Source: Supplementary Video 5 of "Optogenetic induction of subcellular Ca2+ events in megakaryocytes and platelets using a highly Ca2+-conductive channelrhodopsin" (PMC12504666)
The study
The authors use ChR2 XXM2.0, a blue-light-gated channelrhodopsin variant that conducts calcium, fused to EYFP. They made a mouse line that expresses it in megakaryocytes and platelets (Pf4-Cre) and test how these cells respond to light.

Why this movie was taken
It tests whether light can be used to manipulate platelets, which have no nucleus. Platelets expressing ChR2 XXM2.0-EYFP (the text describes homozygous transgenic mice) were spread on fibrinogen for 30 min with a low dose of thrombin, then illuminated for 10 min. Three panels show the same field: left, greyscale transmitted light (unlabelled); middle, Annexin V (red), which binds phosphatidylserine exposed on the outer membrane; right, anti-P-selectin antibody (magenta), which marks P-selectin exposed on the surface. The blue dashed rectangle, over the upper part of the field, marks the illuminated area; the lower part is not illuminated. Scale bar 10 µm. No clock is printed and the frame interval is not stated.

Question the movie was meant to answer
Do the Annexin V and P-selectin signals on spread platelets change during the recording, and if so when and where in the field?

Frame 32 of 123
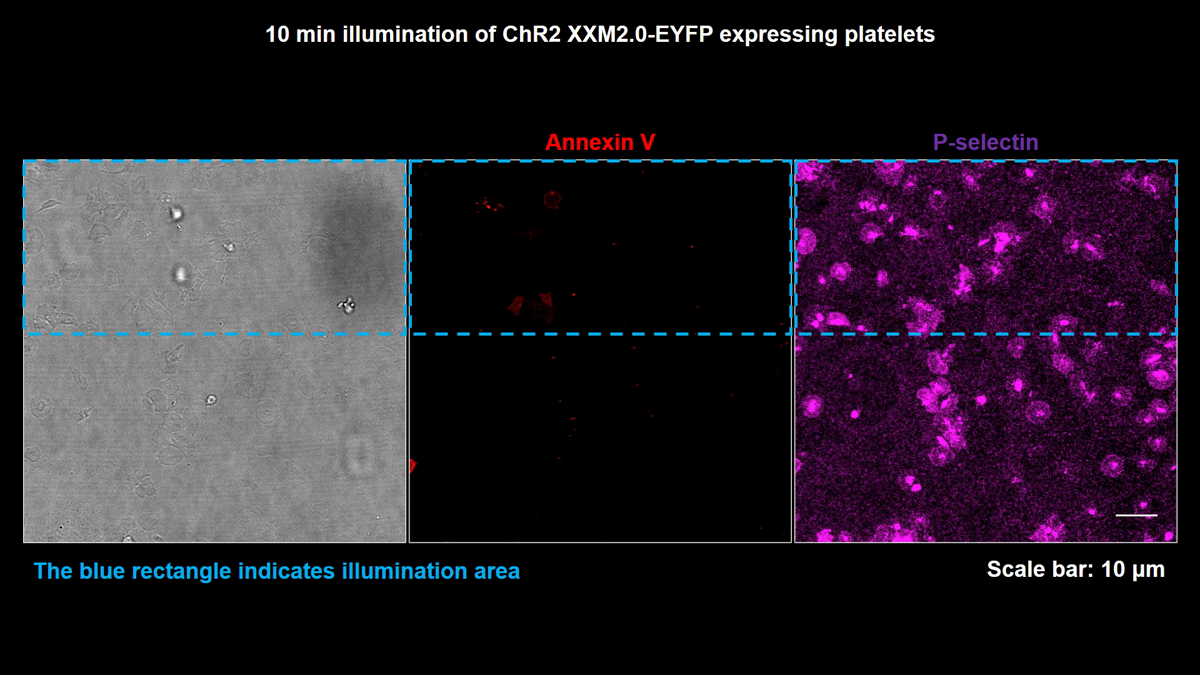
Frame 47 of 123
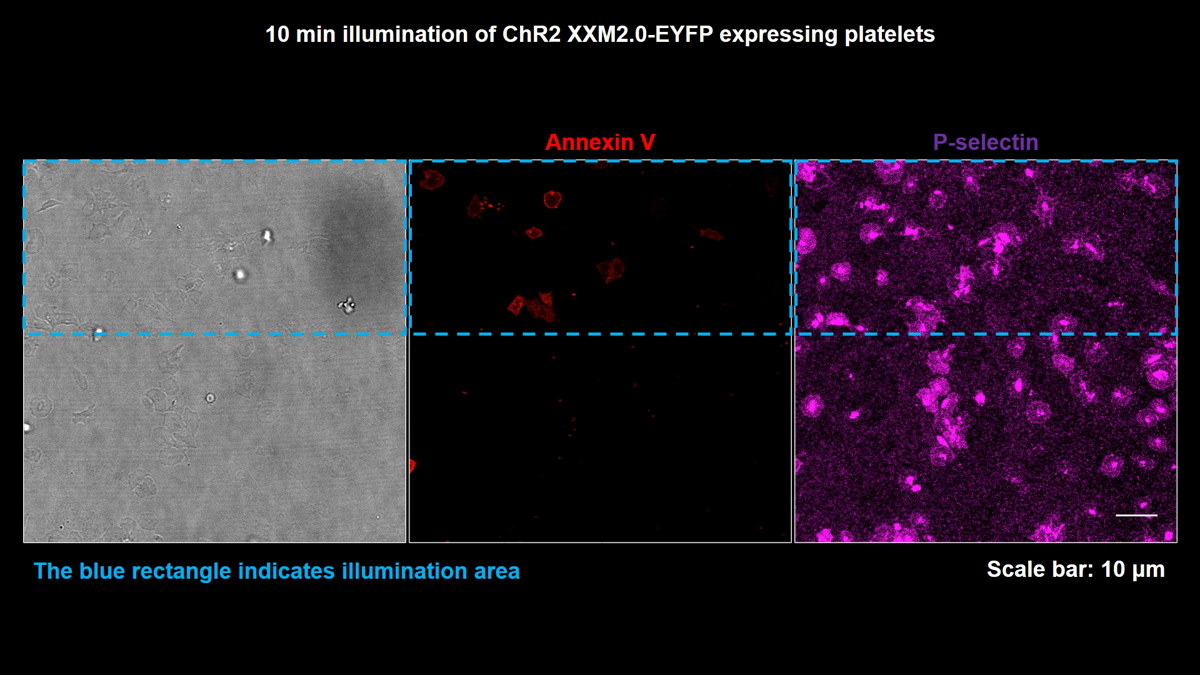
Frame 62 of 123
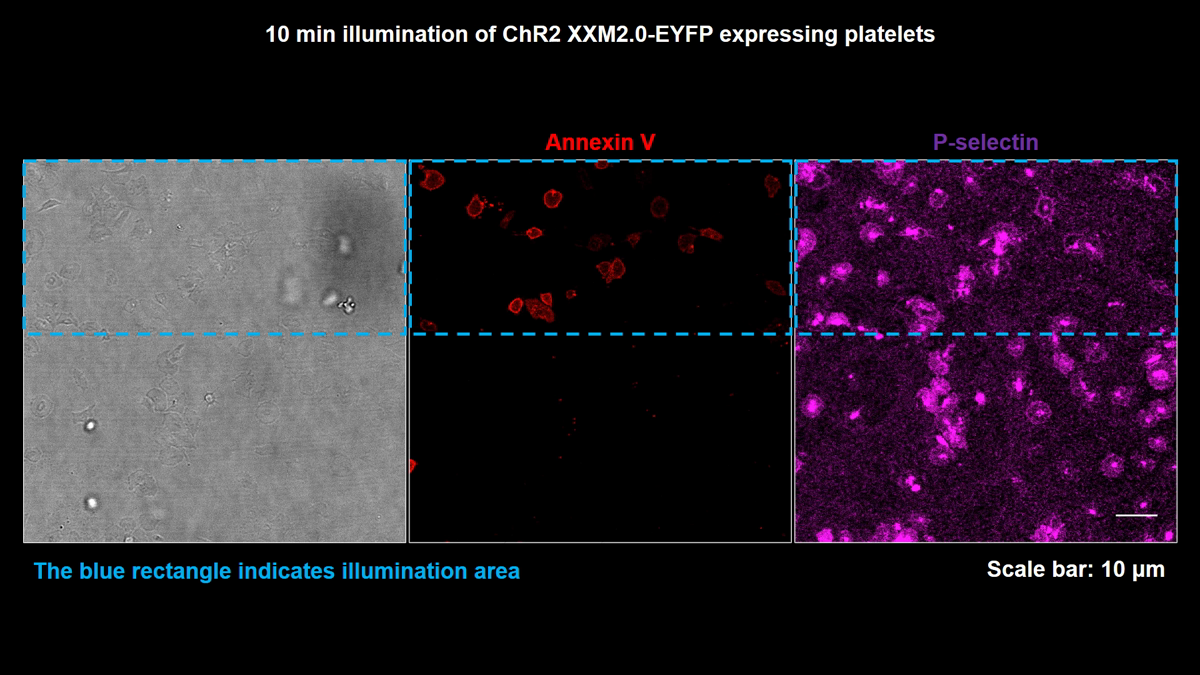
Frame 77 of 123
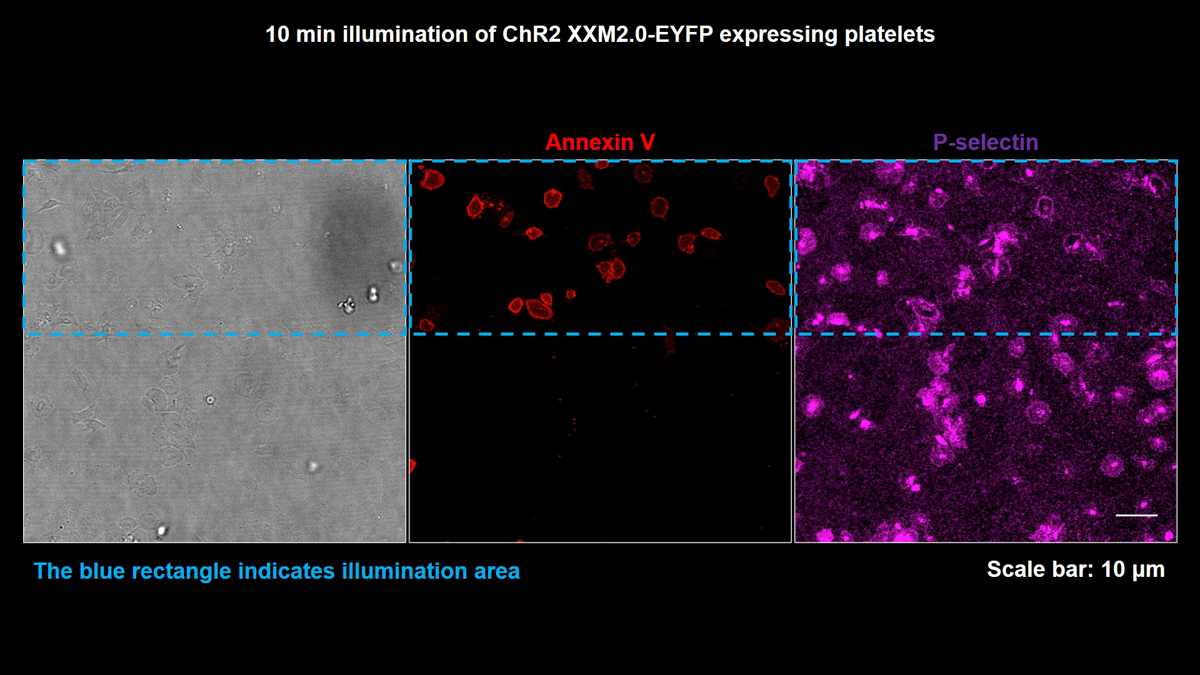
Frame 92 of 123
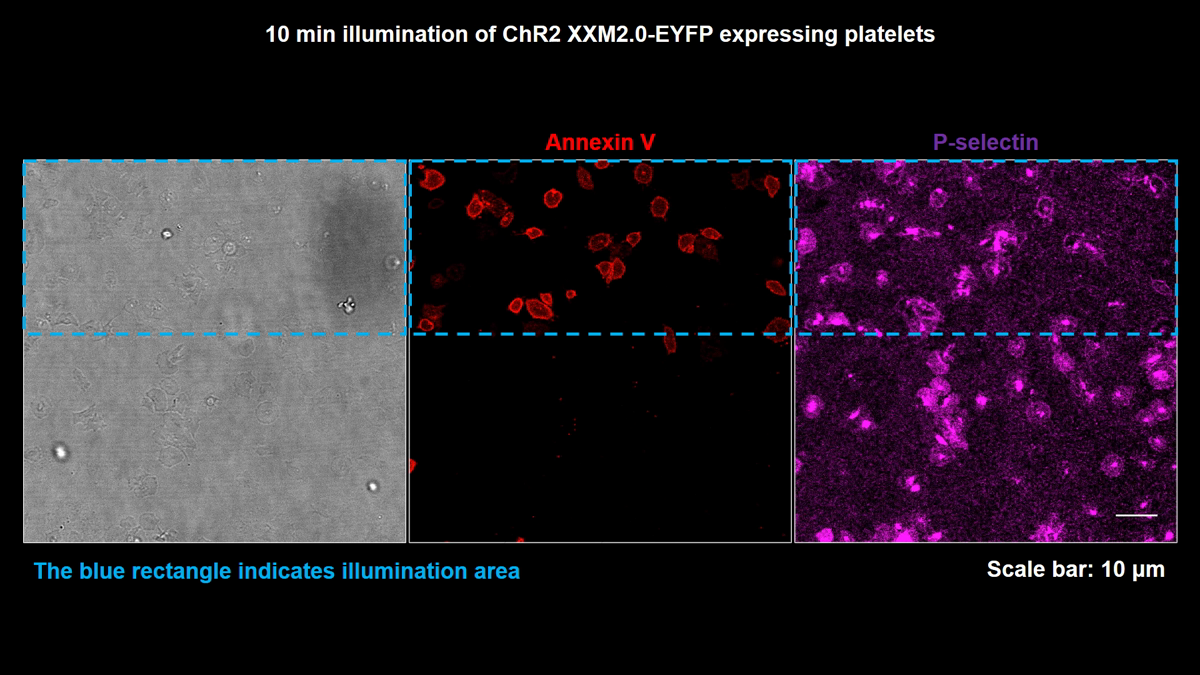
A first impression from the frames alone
P-selectin thins from discs or clusters into rings and falls as platelets become procoagulant. Seen (notes): in several lit platelets, compact P-selectin becomes a ring or diffuse patch around the time Annexin V appears. Responders lose about a quarter of the signal, silent lit cells somewhat less and unlit cells under a tenth. Inference: calpain cleavage of the cortex, membrane doming out of the focal plane, or shedding are all possible. The loss in silent lit cells suggests that light-induced fading contributes much of the fall, so the rearrangement is stronger evidence than the dimming. The background predicts a change in amount, not in arrangement.

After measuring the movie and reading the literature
Some platelets' P-selectin patches hollow into rings
When blue light pushes spread platelets into the clot-promoting state, the P-selectin stain in about half of them hollows from a filled patch toward an outline and most lose signal in the imaged plane, probably because the flat cell swells, a pattern already visible in the paper's own figure.

What cannot be decided comes first: there is no z-stack, inhibitor or channel-free control, so the cause is untested. My one indirect test of swelling, a lumen darker than background, failed (1 of 16 footprints late, 1 of 16 early).

What is seen is firmer. Spread platelets in the lit half begin as filled P-selectin patches. As they start to bind Annexin V, a subset hollow toward outlines matching the Annexin V stain. The unlit half mostly stays filled. By a fixed criterion, 9 of 14 responders lose more than 20% of their central signal, against 1 of 18 unlit platelets (p=0.0006). Rim/core shift passes in 8 of 14 against 3 of 18, and both criteria in 6 of 14 against 1 of 18. The in-plane total falls to a median 0.78 in responders and 0.93-0.96 in unlit cells. The change tracks each responder's own Annexin V onset (n=13, Spearman 0.77, p=0.002). Drift and background are negligible.

Against this: the rim/core rank test is marginal (p=0.046 or 0.11), three responders shift the other way, and 9 of 14 touch a neighbour. In isolated responders core loss stands but total loss is not significant. Two of 13 gain signal in widened masks.

The first reader's suggestion that fading contributes much of the fall is not supported. It rests on three silent cells (0.82, 0.85, 1.13), and early fading is equal in lit responders and unlit cells (p=0.66). Of the reader's other options, membrane doming fits best: Fig. 8b transmitted light shows spread platelets rounding while P-selectin becomes rings, and the rebuttal calls that panel platelet ballooning. Shedding may add to the loss; calpain cannot be judged.

The paper shows these rings in this same field (Fig. 8a) and in Fig. 8b, but words them as P-selectin 'exposure'. The passages read do not time the rearrangement by cell or report a fall. In fixed masks no responder gains signal, and many platelets stain before light, so Fig. 8d may count rings rather than new surface P-selectin; that is inference.

The nearest independent paper opened, PMC5459805, imaged ballooned PS-exposing platelets with P-selectin on fibrinogen. What is left is per-cell timing and a caution about 'exposure', from one field. The finding is real in a subset, ordinary, and visible in the source figure.

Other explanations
1. Light-induced fading as much of the fall (first reader). FOR: two of three silent lit cells fall to 0.82-0.85. AGAINST: the third rises to 1.13 and silent cells do not differ from unlit (p=0.52, n=3, underpowered); over the first 10 time points, before most responses, lit responders and unlit cells fade equally (slopes -0.019 and -0.020, p=0.66). About 10% as main cause; it cannot make rings.
2. Shedding of P-selectin on vesicles or by cleavage. FOR: known vesicles from procoagulant platelets carry P-selectin (PMC7062866); widened masks still lose a median 22%; the rim falls in several responders. AGAINST: no dispersing P-selectin was identified. Not excluded; about 15% as main cause, more as a contributor.
3. Calpain breakdown of the cortex: could lie upstream of swelling; untested.
4. Net new P-selectin exposure (paper's wording). Predicts a rise; in fixed masks 0 of 14 responders rise and 12 of 14 fall by more than 5%, though 2 of 13 rise to 1.04 and 1.07 in widened masks. Out-of-plane exposure is not excluded.
5. Mixed masks, cells landing or sliding, drift, focus or display. Drift and background are stable; neighbour mixing is real for 9 of 14 responders, but core loss survives in isolated cells. About 5% for the whole effect.

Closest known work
Nearest: PMC12504666 itself (passages and Fig. 8 opened), same field and same rings, called exposure; left as new are only per-cell timing and the in-plane fall. Next: PMC5459805 (passages opened; its figure not viewed): ballooned, Annexin V-positive human platelets imaged with P-selectin on fibrinogen after thrombin; agonist-driven endpoint, no onset-aligned P-selectin in the passages read. PMC7062866 (review, passages opened): calcium, PS, rounded balloons, vesicles carrying P-selectin; it also says ballooning is seen on collagen but not fibrinogen, which differs from this case. PMC6012506 (passages opened): mouse platelet ballooning on collagen; P-selectin by flow cytometry in the passages read. PMC6717295 (passages opened): ballooning in trauma; P-selectin on microparticles. PMC6591288 (passages opened): calpain-dependent platelet death with P-selectin and PS.

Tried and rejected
Whole-half P-selectin means (lit 57.8 to 55.6, unlit 49.3 to 50.6) dilute the effect. Masks from the final Annexin V footprint take in arriving signal (labels 17 and 23), so start-frame masks were used for amounts. The lumen-below-background test failed: 1 of 16 late, 1 of 16 early. The silent-lit control has only three cells. Restricting to isolated cells leaves three or four responders. Three unlit cells also exceed the shift threshold, from rim gains, with no Annexin V. Searches for P-selectin redistribution in procoagulant platelets found no closer paper. Correction to my first draft: a remark that six units were not independent had no measurement behind it; the measured number touching a neighbour is 9 of 14 responders.

